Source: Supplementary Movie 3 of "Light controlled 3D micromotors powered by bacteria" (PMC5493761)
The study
The authors print 3D microstructures in SU-8 photoresist on a coverglass by two-photon polymerization, add swimming E. coli, and test whether the cells can act as propellers for them. The strain, HCB437, is a smooth swimmer (it does not tumble). Each structure has a fixed central axis, a rotor around it (external radius 7.6 µm, four spokes, 15 tilted microchambers in the rim, each sized for one cell body with the flagella left outside), and a surrounding ramp with barriers meant to guide cells up from the glass. The rotor sits about 3 µm above the glass.

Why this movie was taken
It shows a large, dense array of these structures in a bacterial suspension. It is a single bright-field view of 36 units in a 6 by 6 grid; there is no fluorescent marker, and grey levels only show optical contrast. A 60x water-immersion objective was used. The frame interval is not stated for this movie, and no clock or scale bar is visible. Whether the cells carry an additional plasmid here is not stated.

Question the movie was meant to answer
How does each rotor behave in the bacterial suspension, and how similar is the behaviour across the array and over time?

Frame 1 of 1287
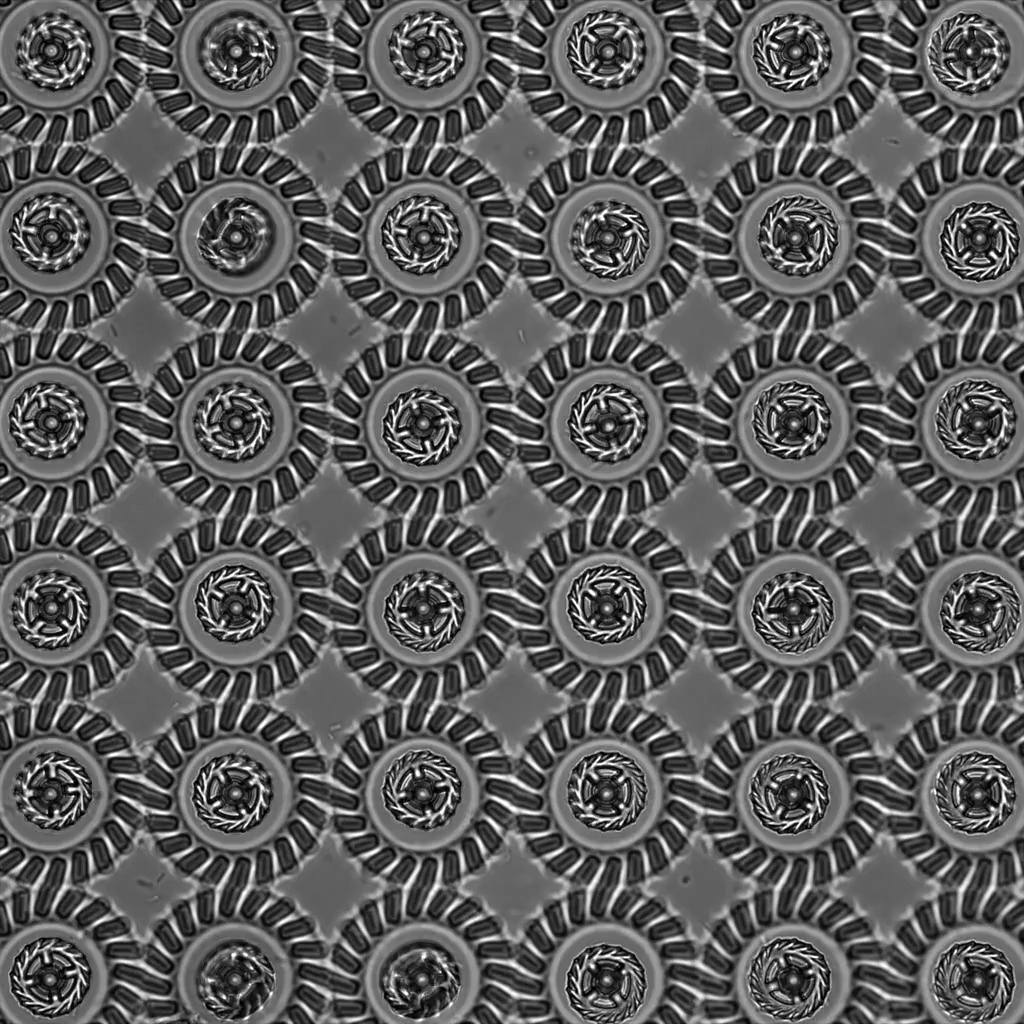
Each unit is a micromachine meant to run on *E. coli* swimming. In this species, rotary motors powered by proton flow across the inner membrane turn helical flagella, which bundle behind the cell and push it forward. HCB437 cells do not tumble, so they keep pushing rather than reorienting and backing out. Swimmers tend to travel along surfaces, so cells reaching the ramp should be steered by its barriers up to the rotor rim. A cell body that enters a chamber is held while its flagella, still outside, keep pushing. Because all 15 chambers tilt the same way, the thrusts should add into one torque around the axis, set by how many chambers are filled and how hard each cell pushes.

The suspension is already present: a few rod-shaped cells lie over the open glass between ramps. All 36 rotors are on their axes, with spokes at differing angles. Most rims are fairly sharp, but a few, including one in the second row and two in the bottom row, are partly blurred, probably because those rotors are tilted on a loose axis, perhaps from uneven loading. A still frame cannot show rotation, and chamber occupancy is not clear at this scale. Later frames will test whether the rotors turn, in which direction, and how uniformly.

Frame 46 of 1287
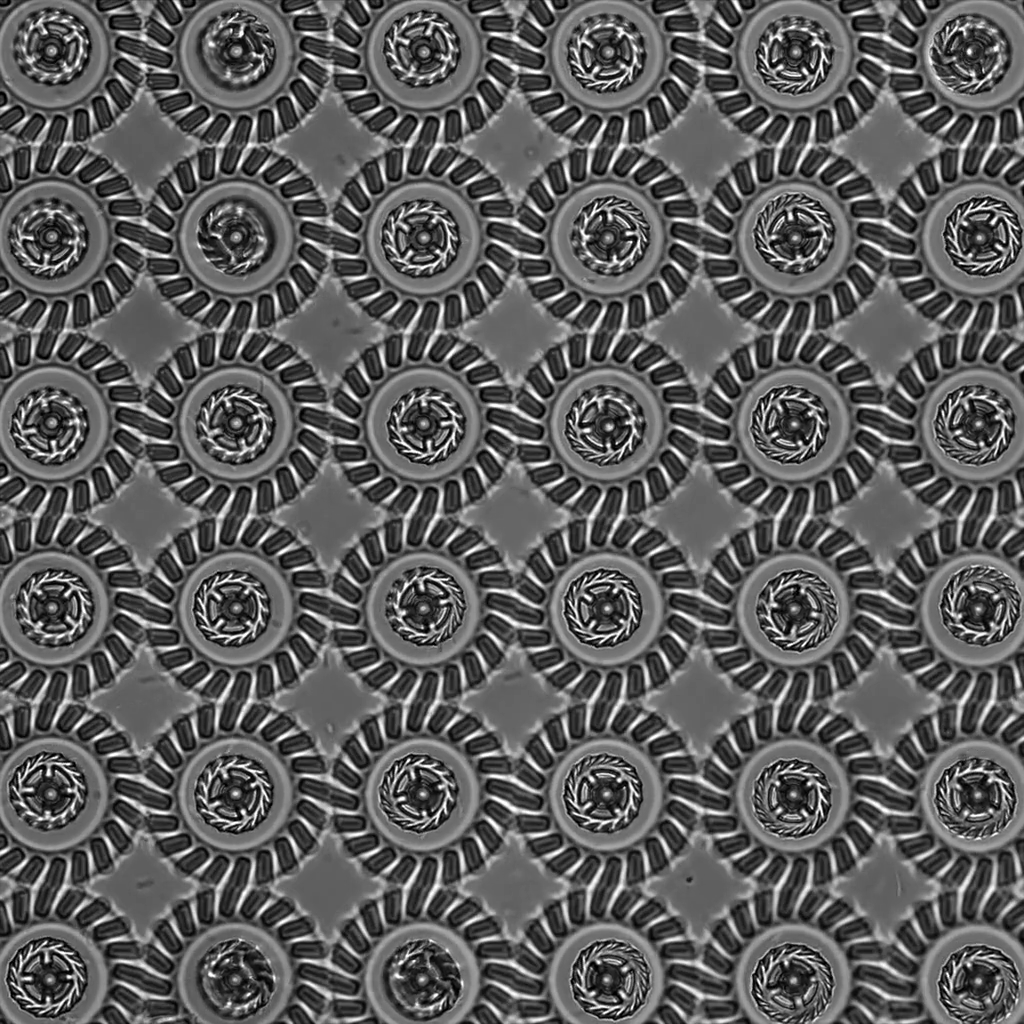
All 36 rotors are turning the same way, counterclockwise, which is what *E. coli* pushing from identically tilted chambers should produce. Each rotor has advanced about 60 to 100 degrees, typically 1.9 degrees per frame, without stepping backward. Thermal motion would push either way equally, so it cannot be the drive. At this scale inertia is negligible, so a rotor coasts nowhere and keeps turning only while cells keep pushing. Neighbours differ in pace and in spoke angle, so nothing suggests they are locked in phase.

Over the open glass, some rods have gone and others have appeared, so free cells still pass between ramps; capture in a chamber is not resolvable. In the tilted second-row rotor the sharp side has moved from the upper left to the lower left, roughly as far as its spokes. The tilt therefore seems to travel with the rotor, as expected if uneven filling or an off-true fit tips the rim.

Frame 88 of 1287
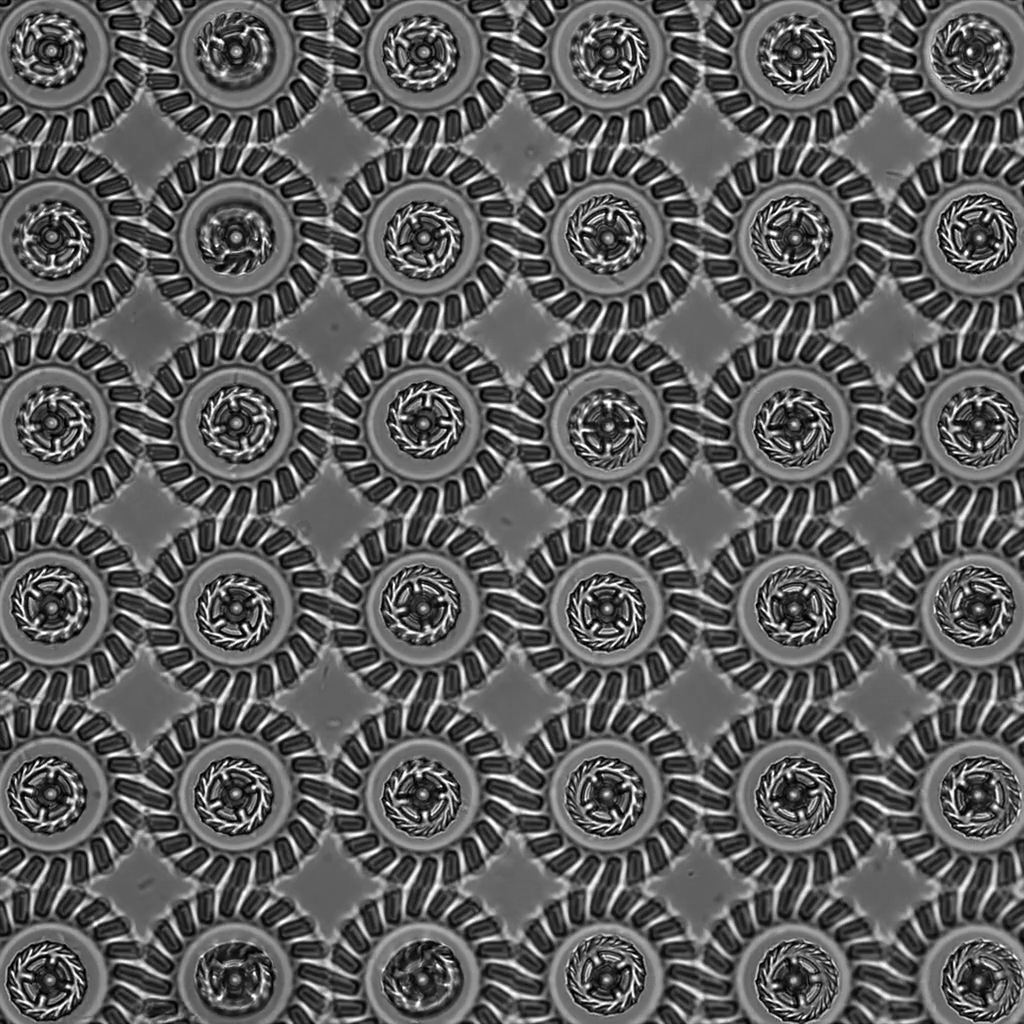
The trapped *E. coli* are probably supplying a sustained torque: every rotor keeps turning counterclockwise at the pace it had before, typically 1.9 degrees per frame, and none stalls. Because drag absorbs that torque at once, each rotor's speed should follow the current thrust of its own cells and the friction on its own axis. Speeds run from about 1.3 to 2.3 degrees per frame, so units drift in and out of phase.

The tilted rotors show that fit matters too. In the second-row unit the sharp side has shifted from lower left to the bottom, about 60 degrees, the same as its spokes. The other tilted units in the top and bottom rows also carry their lean round counterclockwise. A tilt that rides with the rim fits uneven chamber filling on a loosely fitting axis, though a slightly misshapen rotor would look the same.

Free cells still come and go over the glass, so swimmers remain available, but I cannot see any entering a chamber.

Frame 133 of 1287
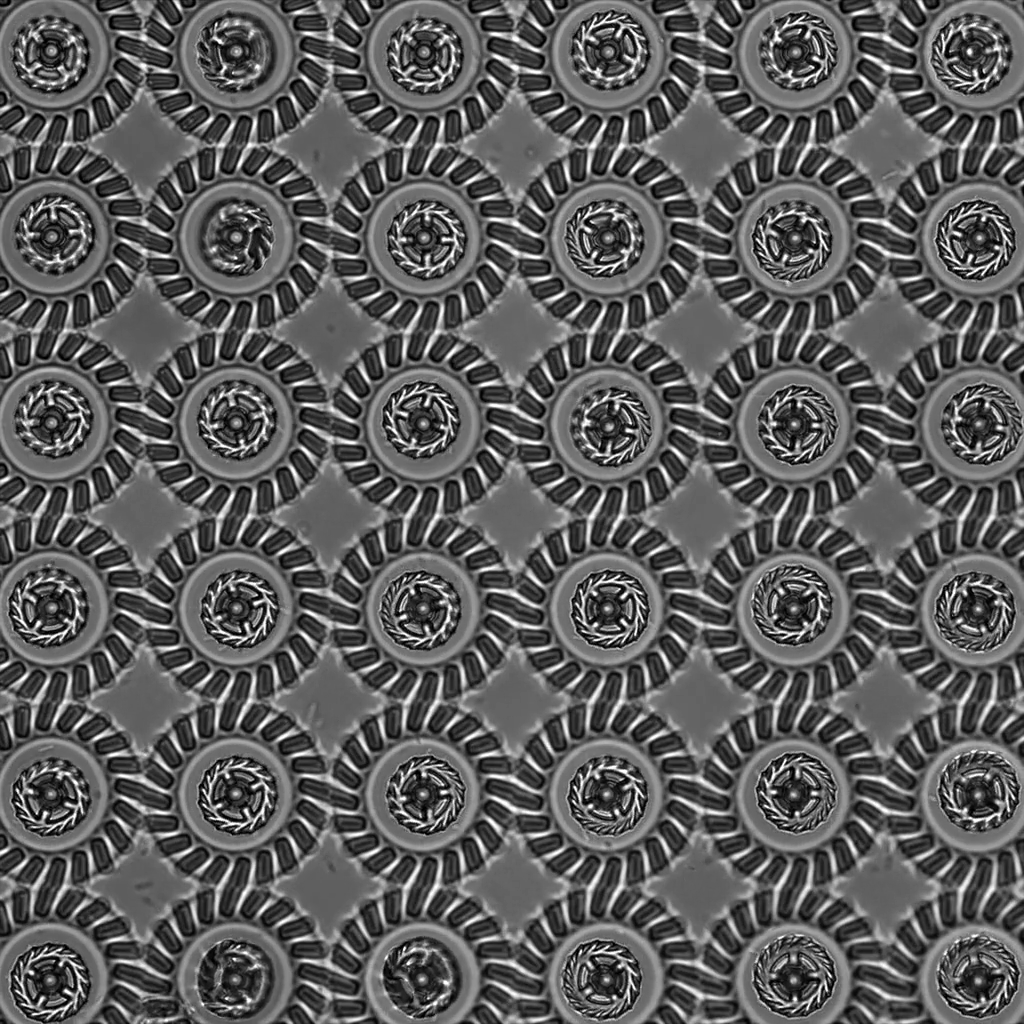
The rotors keep being driven, most simply by trapped *E. coli* still pushing: all 36 go on turning counterclockwise at an unchanged typical pace. In the tilted second-row rotor the sharp side moves from the bottom through the lower right to the right. The tilted second units of the top and bottom rows shift their lean the same way.

In the strongly tilted units the lean advances by about as much as the spokes, here roughly 70 degrees. That favours a rim tipped by uneven cell thrust or by its own shape, with the tilt carried round by the rotation, over a rotor that precesses on its axis at a separate pace. Milder leans also circulate in other units, so play on the axis is probably common and differs only in degree.

Free rods continue to come and go between the ramps, though none can be seen docking. Granular material, perhaps a clump of cells or debris, has come onto the barriers between the first two bottom-row units.

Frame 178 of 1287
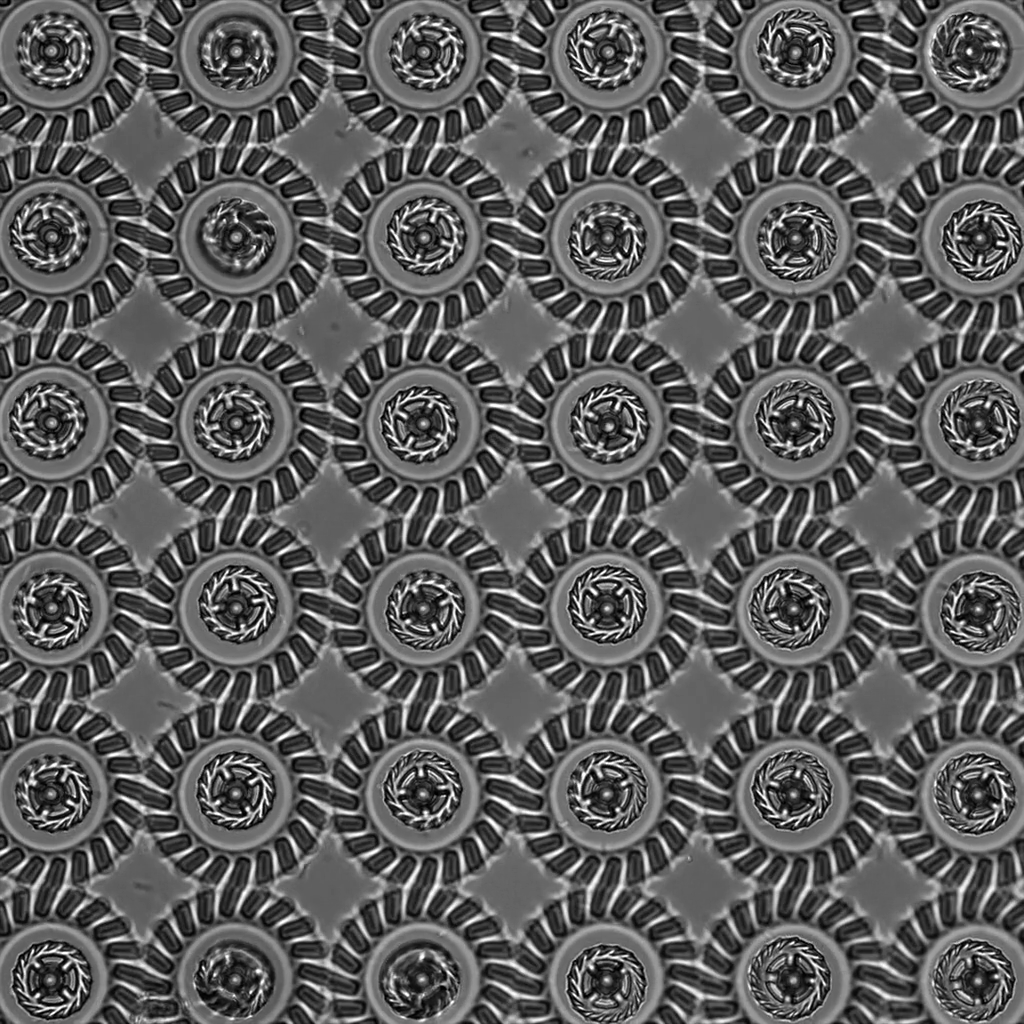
The rotors share a direction as well as a drive, which is what trapped *E. coli* pushing from identically tilted chambers should produce. In the second-row unit the sharp side carries on counterclockwise from the right to the upper right, and the strongly tilted units in the top and bottom rows shift the same way. The sense also shows in gentler leans: the fourth and fifth rotors of the second row move theirs from lower left to bottom and from lower left to lower right.

The pace is less uniform. The second top-row rotor turns about 80 degrees over this interval and the second-row one below it about 65, while the third bottom-row rotor turns about 95. Filling, cell thrust or friction on the axis probably differs between them. The fourth rotor of the third row keeps a tilt that comes round with it; it looks stronger or milder depending on which way it points, so a single frame is a poor guide to its lean. Free rods still pass over the glass, with no docking resolved.

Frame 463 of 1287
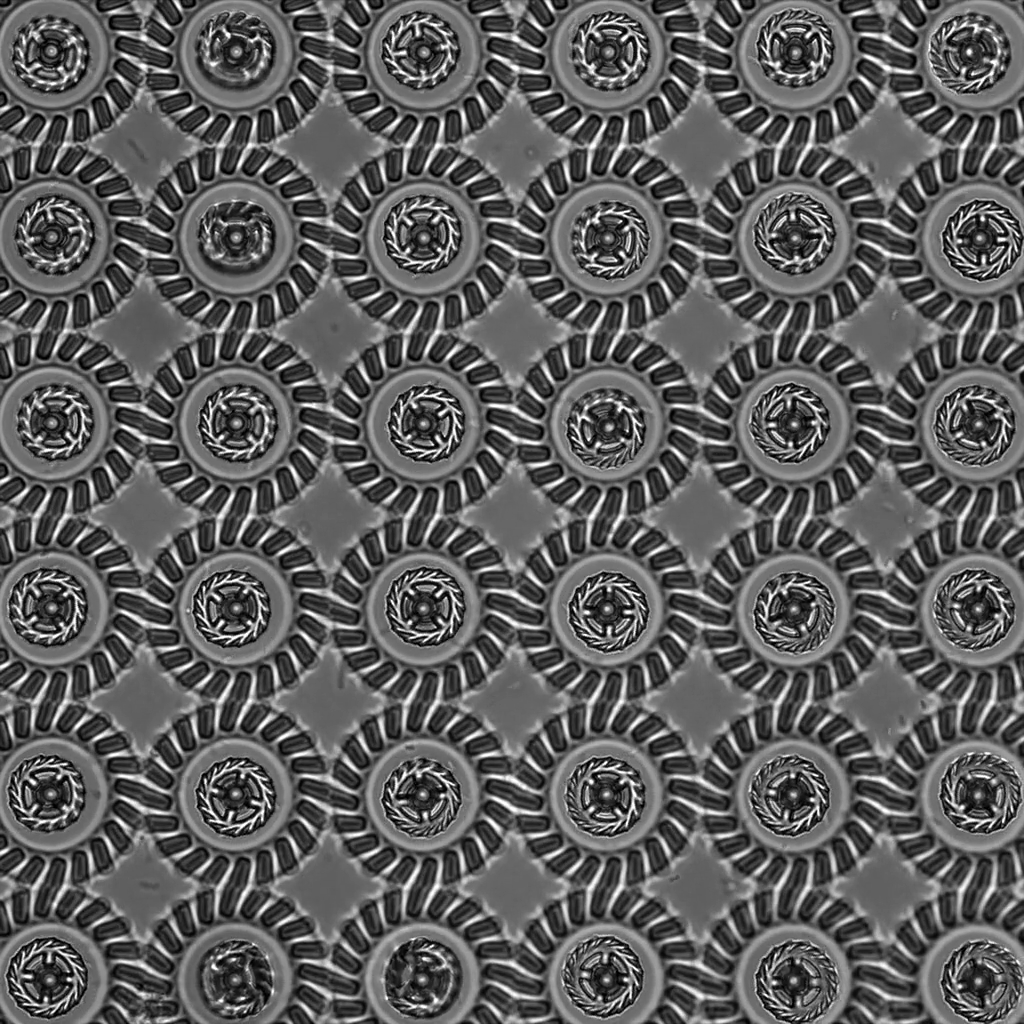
One motor has failed while its neighbours run on. The sixth rotor of the second row, until then the fastest at about 2.2 degrees per frame, stops dead near frame 343, within a few frames. Fifteen cells would hardly quit together, so a mechanical jam is likelier than loss of thrust. Small bodies keep flickering at fixed spots on its rim, so trapped *E. coli* are probably still moving in or at the chamber mouths.

The other 35 keep turning counterclockwise. The second-row tilted rotor carries its lean through about 1.1 circuits, to the top, close to 65 frames per quarter-turn; such regularity fits cells staying in their chambers and averaging over many flagellar motors. The third rotor of the fourth row is less steady: it drops from about 2.1 to 1.6 degrees per frame after frame 330, dips again near 440, then recovers. Its lean slides around the rim meanwhile, so a shift of fit or friction on the axis is a plausible cause.

Swimmers still come and go without crowding; one small dark body between ramps stays put, perhaps a stuck cell.

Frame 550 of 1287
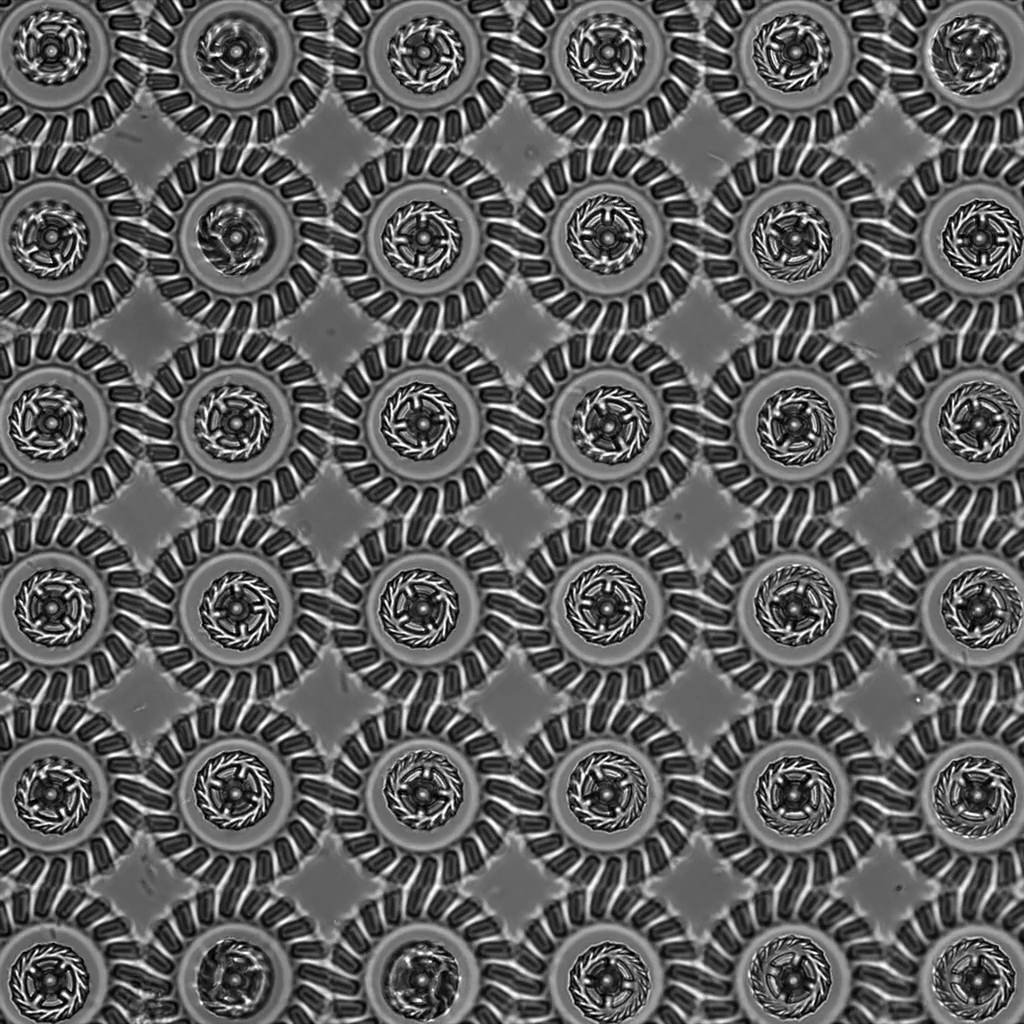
The trapped *E. coli* are still pushing at about the same strength in 35 of the rotors, which turn counterclockwise at a typical 1.9 degrees per frame as before. The sixth rotor of the second row stays jammed at the same spoke angle. In the second-row tilted rotor the lean moves on from the top, through the left, to the lower left. That is roughly a third of a turn in 87 frames, close to its earlier quarter-turn per 65 frames. Because drag balances thrust immediately, an unchanged pace suggests that neither the number of trapped cells nor their motor output has shifted much.

Units still differ. The two tilted bottom-row rotors turn about 155 and 180 degrees, both faster than the second-row one, and finish nearly opposite each other. The third bottom-row unit leads the second by nearly a fifth, as it did over the preceding interval, so the difference looks like a lasting property of each rotor, perhaps its filling or axis friction, rather than a fluctuation.

Free rods still pass without crowding. The small dark body between the upper ramps remains in place, consistent with a stuck cell.

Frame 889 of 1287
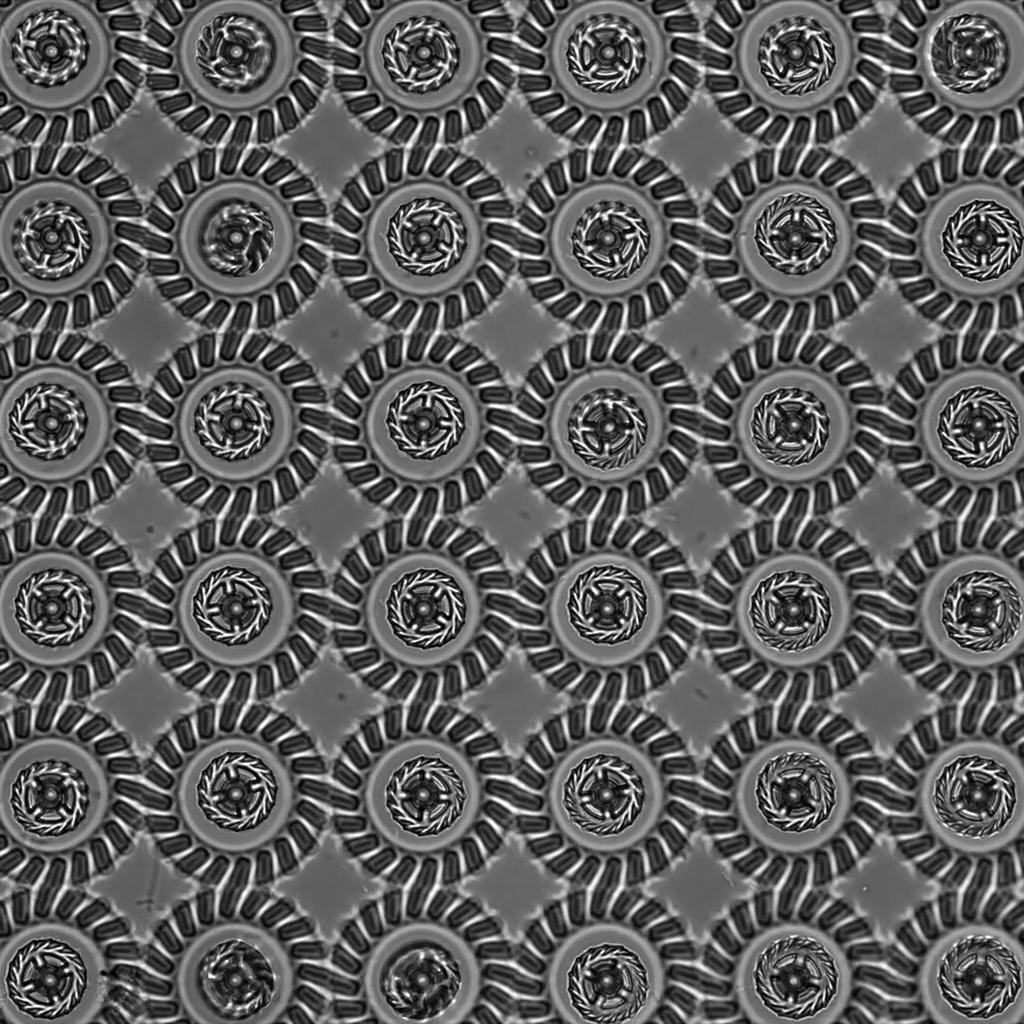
The trapped *E. coli* still supply a steady drive in most of the array: 35 rotors turn counterclockwise without pausing, at an unchanged typical pace, while the sixth of the second row remains jammed. Flicker persists at fixed spots around its rim, so its cells are probably still active. In the second-row tilted rotor the lean goes through about one and a third circuits, from the lower left to the lower right, roughly 255 frames per circuit. Such constancy suggests stable chamber filling and flagellar motors still powered by proton flow, though oxygen and nutrient levels are not visible here.

Not every unit is constant. The fourth rotor of the fifth row slows gradually, from about 1.9 to 1.7 degrees per frame, perhaps from a lost or weakening cell or growing friction. The two tilted bottom-row units, opposite at the start, now lean about 75 degrees apart, because their different rates accumulate.

A long thin cell or filament comes to rest in the lower-left gap. The granular material below it has crept across the ramp to the edge of the first bottom-row rotor's ring, without slowing that rotor.

